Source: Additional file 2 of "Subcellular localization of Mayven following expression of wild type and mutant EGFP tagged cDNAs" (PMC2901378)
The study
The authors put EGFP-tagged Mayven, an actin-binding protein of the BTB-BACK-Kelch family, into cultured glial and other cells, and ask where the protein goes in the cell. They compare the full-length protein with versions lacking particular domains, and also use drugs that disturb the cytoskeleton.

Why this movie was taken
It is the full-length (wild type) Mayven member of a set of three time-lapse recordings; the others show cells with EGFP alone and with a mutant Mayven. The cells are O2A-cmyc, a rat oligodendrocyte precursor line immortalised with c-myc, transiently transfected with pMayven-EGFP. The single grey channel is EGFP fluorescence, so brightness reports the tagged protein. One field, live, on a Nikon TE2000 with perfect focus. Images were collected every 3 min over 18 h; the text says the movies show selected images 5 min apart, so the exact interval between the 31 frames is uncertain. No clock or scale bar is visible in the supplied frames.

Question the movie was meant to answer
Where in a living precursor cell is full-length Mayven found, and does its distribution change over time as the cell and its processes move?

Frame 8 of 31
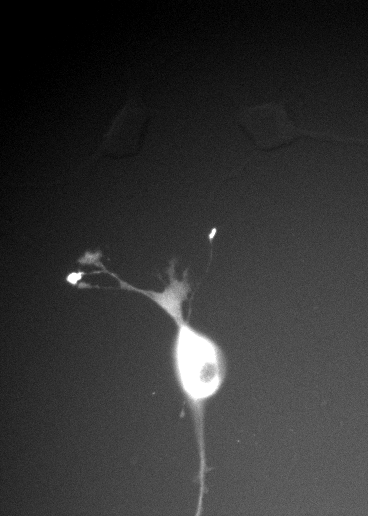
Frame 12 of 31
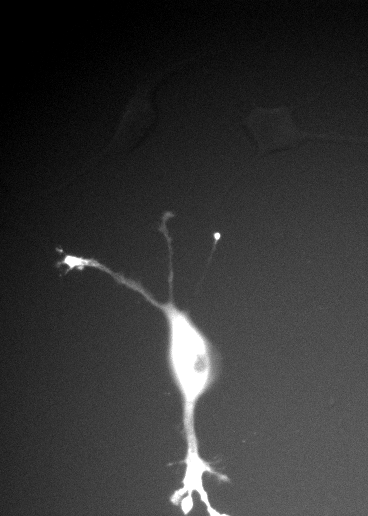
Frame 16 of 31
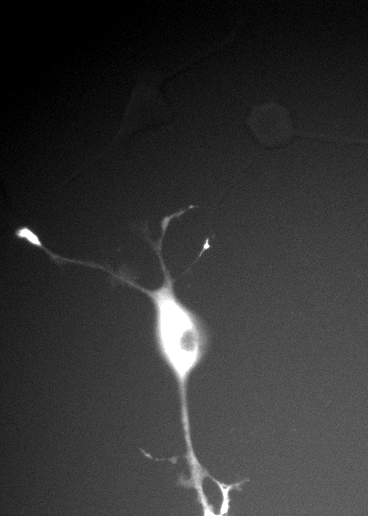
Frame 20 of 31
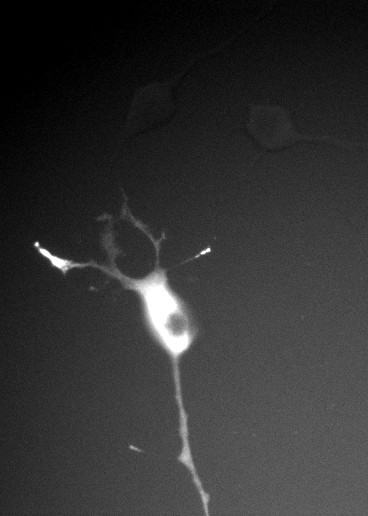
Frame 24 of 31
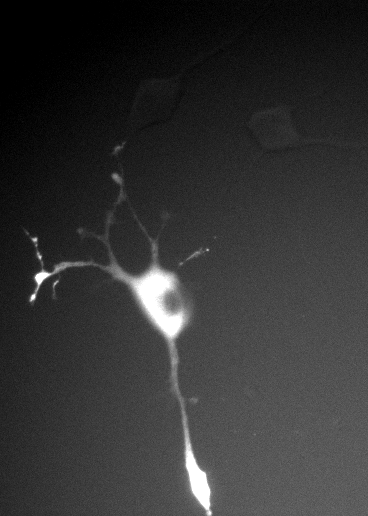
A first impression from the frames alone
Small bumps and fans recur on the trailing shaft, and some seem to drift outward like growth-cone-like waves. Seen: a stub lies near the body in frame 7 and a spiky fan lies farther out in frames 8-10. A bump is present in frame 18. Another appears near the body in frame 21, followed by spurs in 23-25 at generally greater distance and a fan in 26-27. A new swelling with a faint veil stands just below the body in frame 31. Established: actin-rich growth-cone-like waves travel outward along neurites of cultured neurons. Inference: the precursor may launch similar waves, which would link these separate fans into one repeating process the notes do not describe. The bumps are dim, so Mayven would not be strongly enriched in them. Sampling is too coarse to prove that one bump moves rather than several arising independently.

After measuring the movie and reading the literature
Side fans on a cell arm mostly stay put
Small fans really do sprout along the rear arm of one moving glial precursor, but three of four that could be followed stayed at one place on the dish, and the one that seemed to move outward did so in hops that could equally be separate sprouts.

The test that would decide this, a kymograph at the original 3 min rate with an actin label, cannot be run on this file. What follows rests on one cell and four followed events.

The first reader saw dim bumps and fans along the trailing process of a Mayven-EGFP precursor and wondered whether they are outward-moving waves. The protrusions are real. After removing stage jitter and straightening the shaft, the veils and spurs of frames 9-11, 18, 23-26 and 31 exceed the largest background value and are plain in raw crops. The frame 21 bump has no measurable veil, and the frame 22 spur passes only on a one-sided measure.

Three of four events stay put. The frame 7 stub looks like the remains of a collapsing side branch; the next fan appears about 45 px further out and holds one substrate spot in frames 8-11 (lags -4 to +1 px). Its later distance from the soma grows because the soma leaves. The frame 18 bump and a second bump in frames 23-27 also stay roughly in place.

One of four shifts. In frames 21-26 a bump or spur lies at 38, 52, 58, 67, 75 and 91 px from the soma base and advances 37 px on the substrate, more than soma motion explains. Outward chains are longer than inward or static ones (7 versus 3 and 3), but chance gives this with P 0.02-0.07, and the series was chosen after looking. Successive lags are +13, -1, +13, +3, +11 and -2 px; spurs switch sides; in frame 24 an old spur remains while another lies ahead. The static control node jittered by up to 8 px and was lost after frame 23, so the hops do not disprove gliding. A halting wave and independent sprouts both fit. A repeating process is not supported.

Two of the four events, the larger fans, lay where the process then branched; two did not. This is seen, not tested against chance, and cause is unknown. Shaft fans as branch precursors are known in neurons (PMC8714070; compare PMC6168249). Spurs also occur in one EGFP-alone cell, so Mayven is probably not required. The mutant movie cannot test this.

The source passages discuss bright accumulations, not dim fans, and Figures 2, 3, 5 and 6 do not show the movie. Neuronal actin waves are well described (PMC5741660). What is left as new is at most one possible travelling event in a glial precursor.

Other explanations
1) One outward growth-cone-like wave in frames 21-26 that halts mid-shaft (1 of 4 events). For: near-linear distances, outward chain 7 versus 3, final fan. Against: hop and dwell, side switching, old and new spurs together in frame 24, P 0.02-0.07 found after seeing the data. But the hops are not decisive: the static control node itself jittered +8/-5 px. About 0.25.
2) A repeating wave train, as the first reader proposed. Against: 3 of 4 events do not travel; frame 7 stub and frame 8 fan are different structures. Not excluded if waves cross between frames. About 0.03.
3) Stage drift, focus or repeated frames. Against: specks register, mean brightness steady, no repeated frames. About 0.02.
4) Mayven-specific structures. Against: similar spurs with EGFP alone, 1 cell, by eye. Under 0.05; overlaps with the others.

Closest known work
Nearest, passages opened: PMC5741660, neuronal actin waves: growth-cone-like, start at the neurite base, flare on one or both sides, 2-3 um/min, 2-3 per hour. Same: shape and outward direction in frames 21-26. Differs: neurons, F-actin or membrane label, tracks reaching the tip; here 3 of 4 events are static and the fourth stops mid-shaft.
PMC8714070 (passages opened): shaft lamellipodia/filopodia as branch precursors in hippocampal neurons, many lamellipodial branches collapsing. Nearest to the static fans that branch; differs in cell type.
PMC6168249 (passages opened): actin blobs in Drosophila dendrites move both ways and stall at future branch sites; seconds sampling.
PMC3522601 (passages opened): Schwann cell process motility; no travelling shaft fans in the passages read.
PMC5372798, PMC12457675, PMC13538037: seen in search only.
Left as new: at most one possible travelling event in one oligodendrocyte precursor. Searches 10, 17, 27, 29, 38 found no oligodendrocyte-lineage wave paper, but they match only titles/abstracts of open papers.

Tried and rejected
Tests the wave claim needs and that could not be run: a kymograph at the original 3 min rate, an actin label, a volume marker, Arp2/3 inhibition. Not run: motion of the EGFP-control spurs, leading-process fan positions (by eye only), and a chance rate for fan-to-branch matches.
Went against a method or reading: the positive-control branch node was recovered at lags -3 to 0 px in frames 18-21 but jittered +8/-5 px in 21-23 and was lost at 23-24 (r 0.18), so single hops of similar size are not decisive either way. Soma segmentation unreliable in frames 6 and 30; those distances not used. Event linking and the six fitted points were chosen by hand.
Rejected: raw image positions (stage jitter) and soma distance alone (makes static nodes appear to drift). No speed in um/min: no scale bar and uncertain interval.

